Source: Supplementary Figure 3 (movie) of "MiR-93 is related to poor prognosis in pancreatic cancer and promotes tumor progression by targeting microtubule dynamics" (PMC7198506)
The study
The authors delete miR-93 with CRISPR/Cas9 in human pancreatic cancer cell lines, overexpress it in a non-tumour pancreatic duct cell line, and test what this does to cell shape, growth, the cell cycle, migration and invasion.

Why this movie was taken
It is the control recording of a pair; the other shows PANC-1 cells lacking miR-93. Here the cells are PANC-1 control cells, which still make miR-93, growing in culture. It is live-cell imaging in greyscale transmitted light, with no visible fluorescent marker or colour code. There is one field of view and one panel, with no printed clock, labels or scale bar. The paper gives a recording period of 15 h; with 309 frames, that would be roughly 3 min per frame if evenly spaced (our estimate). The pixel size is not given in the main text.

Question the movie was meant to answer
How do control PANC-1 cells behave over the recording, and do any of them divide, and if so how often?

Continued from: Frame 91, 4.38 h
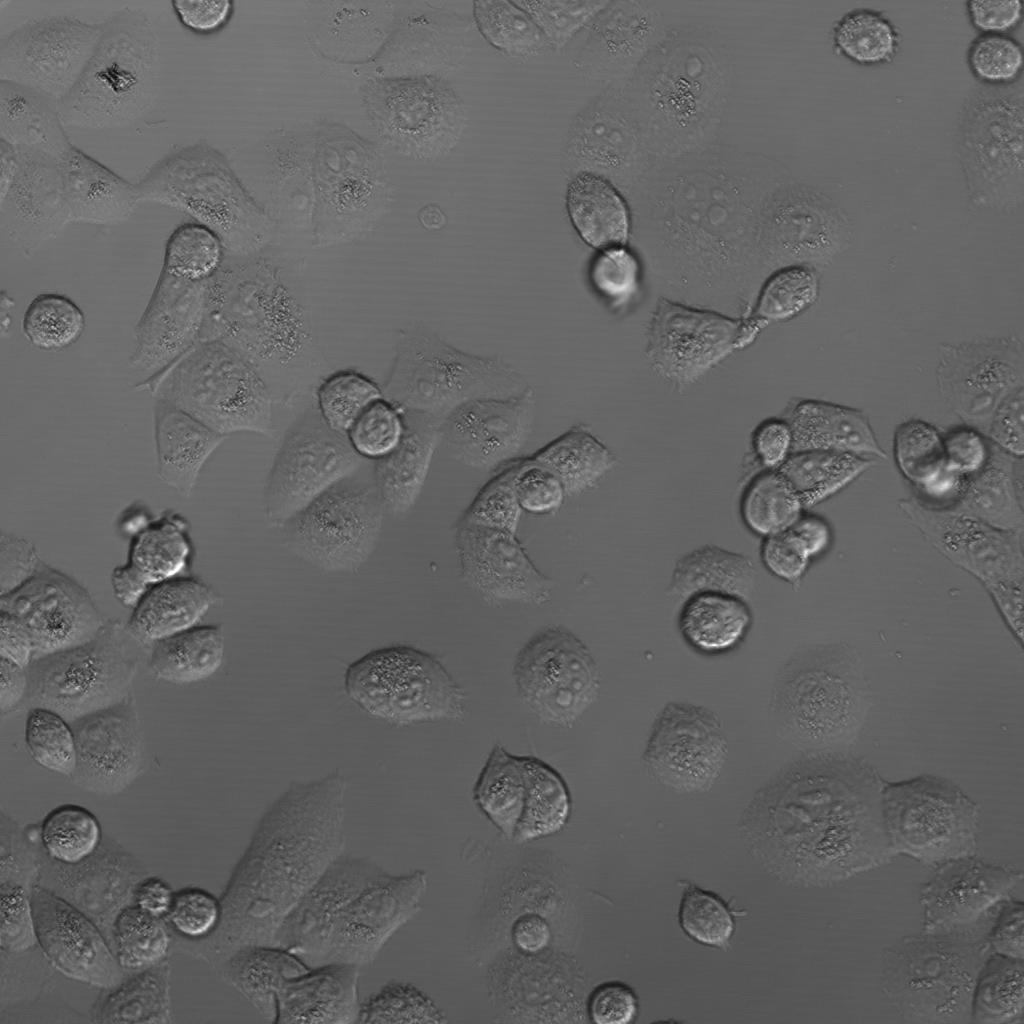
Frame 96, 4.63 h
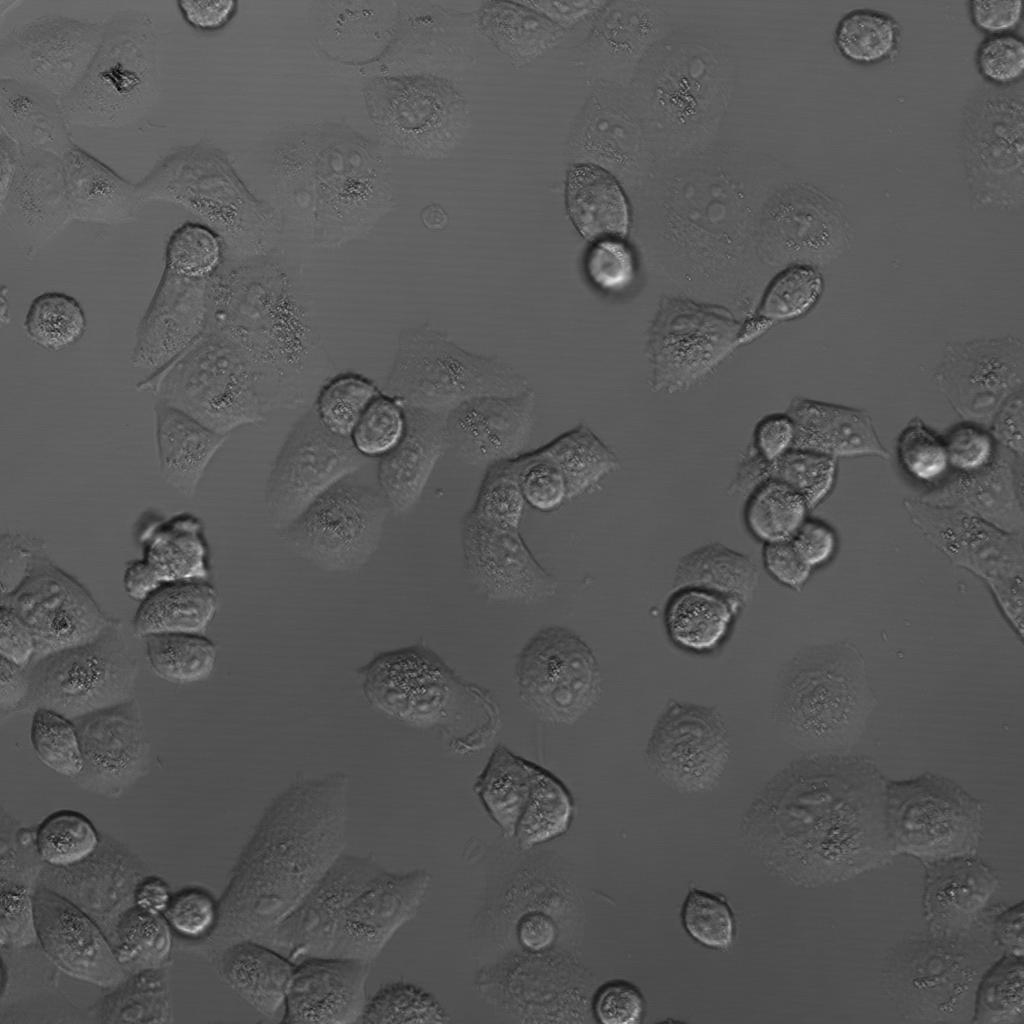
The left-hand neighbour in the right-hand island is still held before anaphase. It stays round and undivided, with its central band persisting from 4.38 h, so its chromosomes are probably aligned while the spindle checkpoint or final attachments finish. The finished daughters remain pressed together; one keeps its pointed corner, but neither has flattened.

The middle cell of the same island changes more. Between about 4.43 and 4.53 h it gives up its long pointed tail and becomes compact, while a thin fringe remains on its opposite side. Adhesions at the tail probably released under actomyosin pull; this could precede mitotic rounding or simply be contraction.

Below the small central island, a solitary spread cell polarises. Its far edge draws in to a spike, and its front, only a point at 4.43 h, widens into a thin lamella with a curled, probably ruffling rim, as expected of branched-actin growth.

The former teardrop cell pushes out a knob near 4.48 h that shrinks by 4.63 h, probably a bleb, without a furrow.

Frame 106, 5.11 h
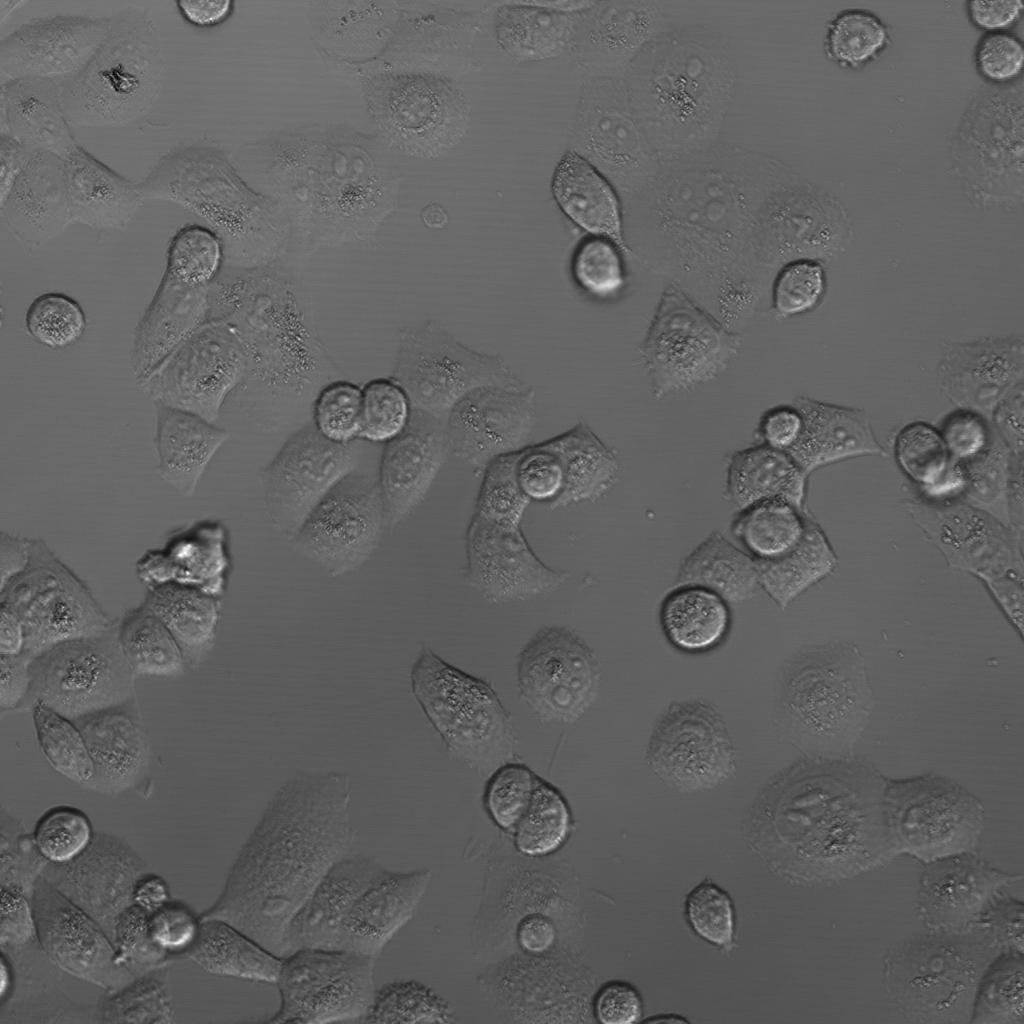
The first division now looks less secure. The two daughters in the right-hand island regain grip after about 4.7 h, but the cleft between them grows shallower instead of deepening. By 4.97 h they share a smooth outline, and by 5.11 h I see one flat, angular cell beneath the rounded neighbour. The furrow may have regressed before the bridge was cut, leaving a binucleate cell, or one daughter may have slipped under that neighbour or its partner; clearly visible nuclei would help decide. The neighbour itself still has not split.

In the upper group, the compact cell breaks its tether between 4.77 and 4.87 h and recoils, leaving a granular patch, probably torn-off or residual cytoplasm.

The polarising solitary cell abandons its curled lamella by 4.72 h, elongates and reaches the pair below. That pair loses its corners and rounds by 5.11 h; its dividing border already existed, so this is contraction, not a new division. The central round pair merely pivots, staying attached.

The former teardrop cell loses its last corner by about 4.7 h and becomes a smooth sphere with scattered granules and no visible nucleolus, which makes mitotic entry more plausible than before.

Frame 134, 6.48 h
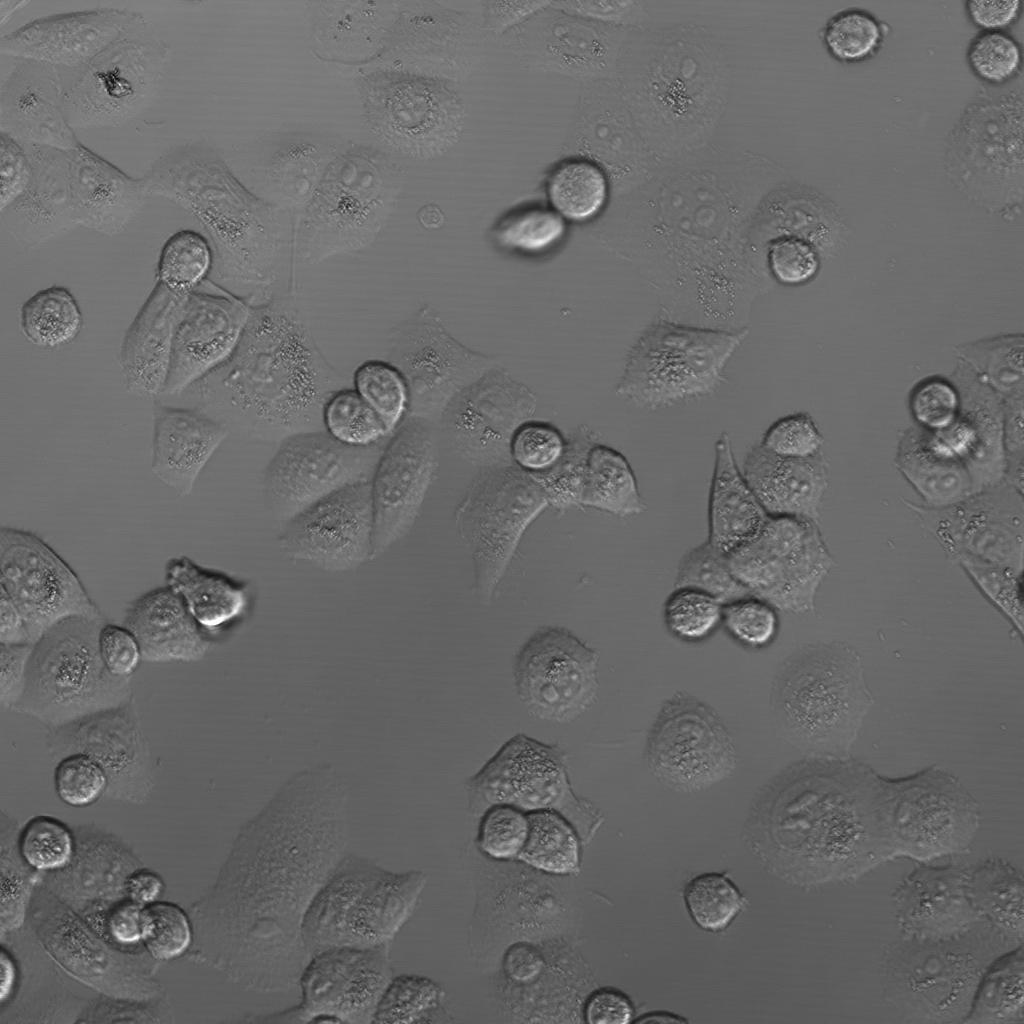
Two cells divide almost together, between 5.31 and 5.60 h. The rounded cell in the right-hand island elongates at 5.31 to 5.36 h and is two lobes by 5.45 h, so its checkpoint was apparently satisfied. Its daughters regain grip and flatten by 6.48 h, within about an hour, although overlap with neighbours hides their individual borders. The isolated sphere just below, the former teardrop cell, lengthens at 5.45 h, is a dumbbell by 5.60 h, and its daughters then stay round and touching. Its earlier rounding was probably not mitosis: it still held a nucleolus-like body around 2.8 h and had corners at 3.6 and 4.1 h, and only from about 4.7 h was it a smooth sphere without one. Mitosis proper may therefore have taken roughly 45 minutes, after hours of loose attachment.

In the upper group, the spindle-shaped cell withdraws its tail and is spherical by about 5.8 h, making it the next mitotic candidate, while its attached partner swings round it. The round cell in the small central island slides out to the upper margin, which argues against stable engulfment by entosis. The central round pair pivots again, its cells pressed along a broad shared border, without respreading.

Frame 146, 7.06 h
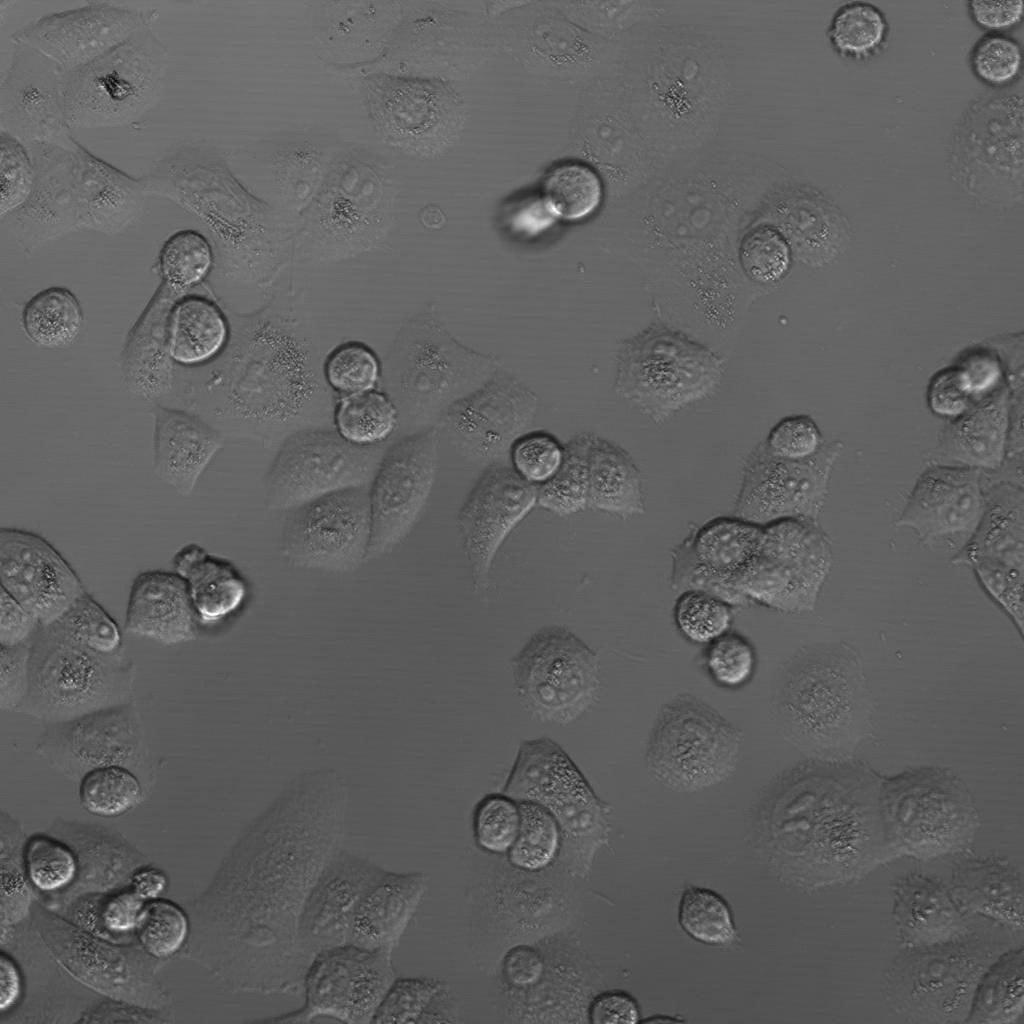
A new and strong mitotic candidate appears in the upper-left island, where a flat, well-spread cell gathers itself into a large smooth sphere, mostly between 6.57 and 6.77 h. Its previously visible nucleus is no longer distinct, which fits mitotic entry, with cortical tension rising as adhesions let go. It has not yet divided, and its spread neighbour stays put.

In the right-hand island, the cell with the tall pointed process draws it in by about 6.96 h and becomes compact, with thick edges against its neighbour. This could be early rounding or ordinary tail retraction. The daughters of the former teardrop cell pivot but remain round about 1.5 h after splitting, so they regain adhesion more slowly than the island's daughters.

The central round pair swings abruptly between 6.67 and 6.77 h and reduces its broad border to a narrow contact, suggesting weak attachment to the dish. The upper-group sphere has not divided. In the left-hand island, a small rounded cell flattens into a wedge, showing that rounding can reverse. I see no new division.

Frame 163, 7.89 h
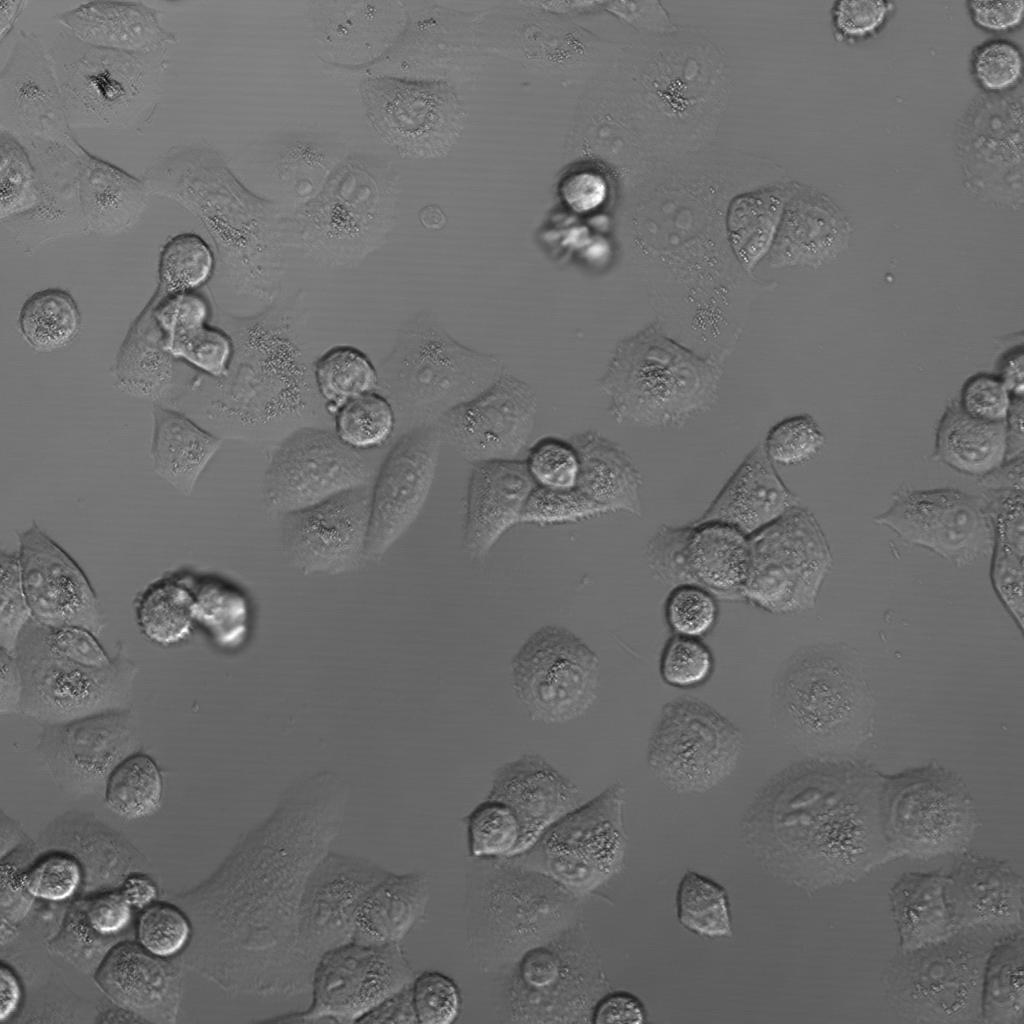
The large sphere in the upper-left island is probably dividing, about an hour after it rounded, though unusually. A point appears on one side by 7.35 h and lengthens to a knob-tipped teardrop by 7.74 h; by 7.89 h a deep cleft separates two lobes. A contractile ring could be furrowing it while cortical pressure distorts one pole, but strong blebbing or respreading could look similar, so two lasting daughters are needed to count it.

In the isolated upper pair, one cell dies and the other may divide. The out-of-focus partner breaks into a cluster of small bodies between about 7.35 and 7.50 h, as expected of apoptotic fragmentation. The sphere stays large and smooth until 7.74 h, about two hours after rounding; from 7.79 h it narrows as a second, blurred body appears from behind it. This fits a furrow cutting along the line of sight, though shrinkage or rolling could look similar.

Elsewhere grip shifts both ways. The granular middle cell of the right-hand island rounds by 7.89 h as its nucleus fades, a new mitotic candidate. The round cell in the upper right flattens by 7.21 h and shares a straight border with its neighbour. Below the centre, one rounded cell appears to flatten from 7.35 h. The former teardrop cell's daughters stay compact and touching.

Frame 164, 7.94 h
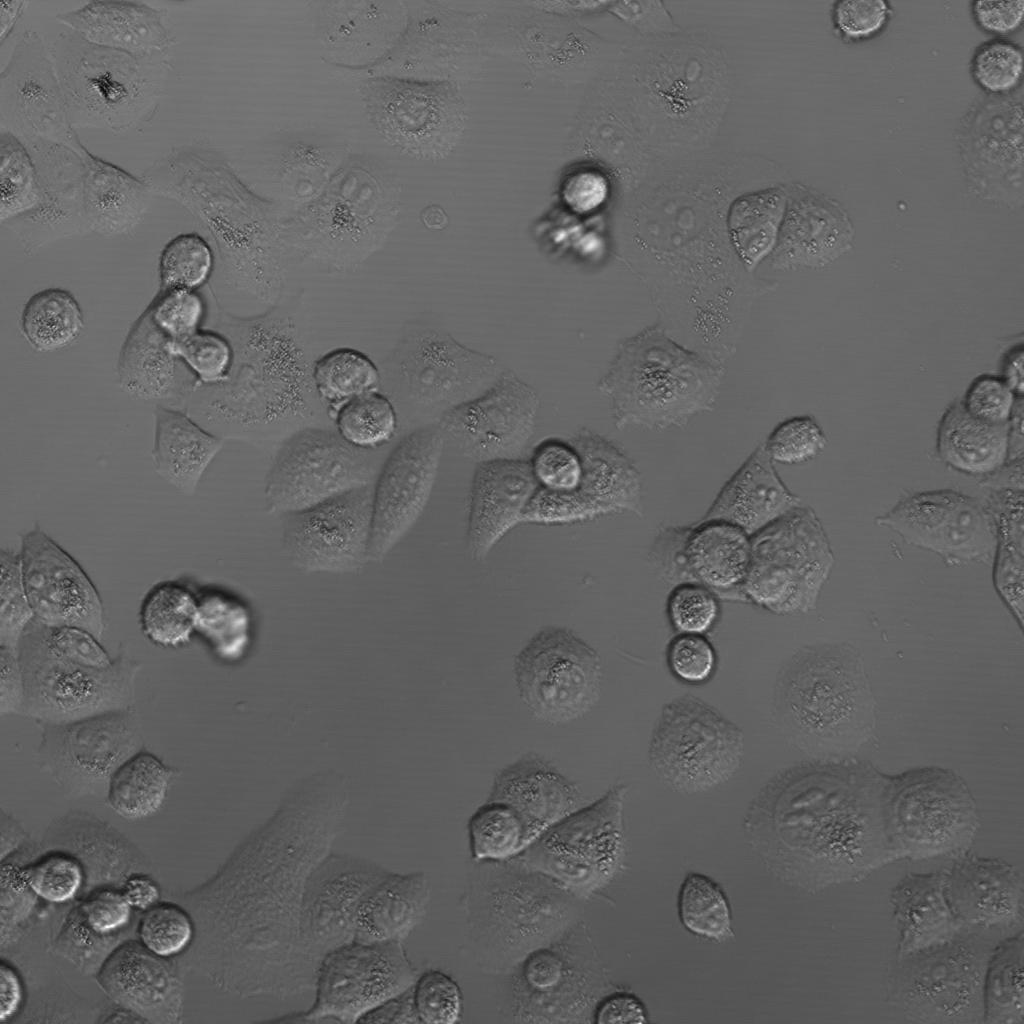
The large cell of the upper-left island now looks more convincingly like two daughters, which strengthens the case for division made at 7.89 h. In about three minutes its lobes become rounder, the straight edge that spanned them disappears, and only a narrow junction joins them. A contractile ring probably pinched the cell, leaving a bridge, while cortical tension rounds each half. Small points persist at the junction and on the lower lobe's outer edge, probably residual adhesions. Separation or respreading must still confirm it, given the misleading first split.

Rounding and gripping remain reversible elsewhere. The lower daughter of the former teardrop cell loses the angular base it had at 7.89 h and becomes spherical, so its hold on the dish was probably weak. The solitary polygonal cell near the lower right likewise draws in corners to form a smooth teardrop, while the compact cell below the left-hand island gains corners and a fine point, suggesting new attachment. None of these three divides.

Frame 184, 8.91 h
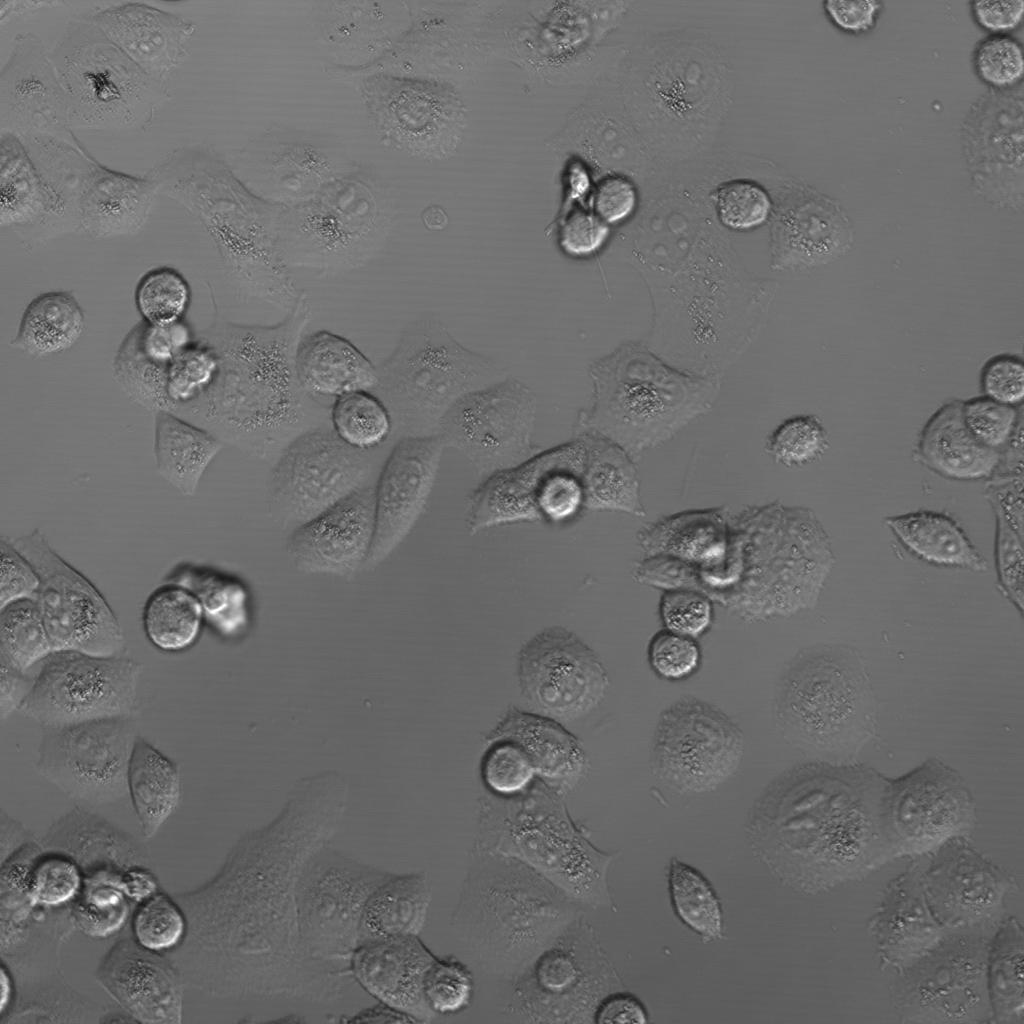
The granular middle cell of the right-hand island divides at the end of this hour. A sphere with no visible nucleus by 8.04 h, it lengthens by 8.72 h and is cut into two lobes by 8.81 to 8.86 h, one lying higher and out of focus. About 45 minutes of rounding before furrowing suits an ordinary mitosis, although overlap with the triangular neighbour hides any bridge. The sphere on the left-hand clump is probably next: a straight bar across its middle, clear at 8.13 and 8.57 h, is probably its metaphase plate seen edge-on.

The isolated upper sphere has become two. One smooth sphere and a second slightly above it are distinct at 8.13 h, and both are smooth and round by about 8.6 h beside the shrivelled remains of the fragmented partner, so division along the line of sight now looks likely. The upper-left lobes also remain distinct, but by 8.91 h one is knobbly, probably blebbing.

In the central touching pair, the upper cell respreads between about 8.28 and 8.57 h with its nucleus visible; after hours of rounding, delayed attachment fits better than recent mitosis. The triangular cell above the right-hand island releases its compact partner between 8.43 and 8.52 h and retracts. The round cell on the small central island slides to the lower edge, favouring riding on top over entosis.

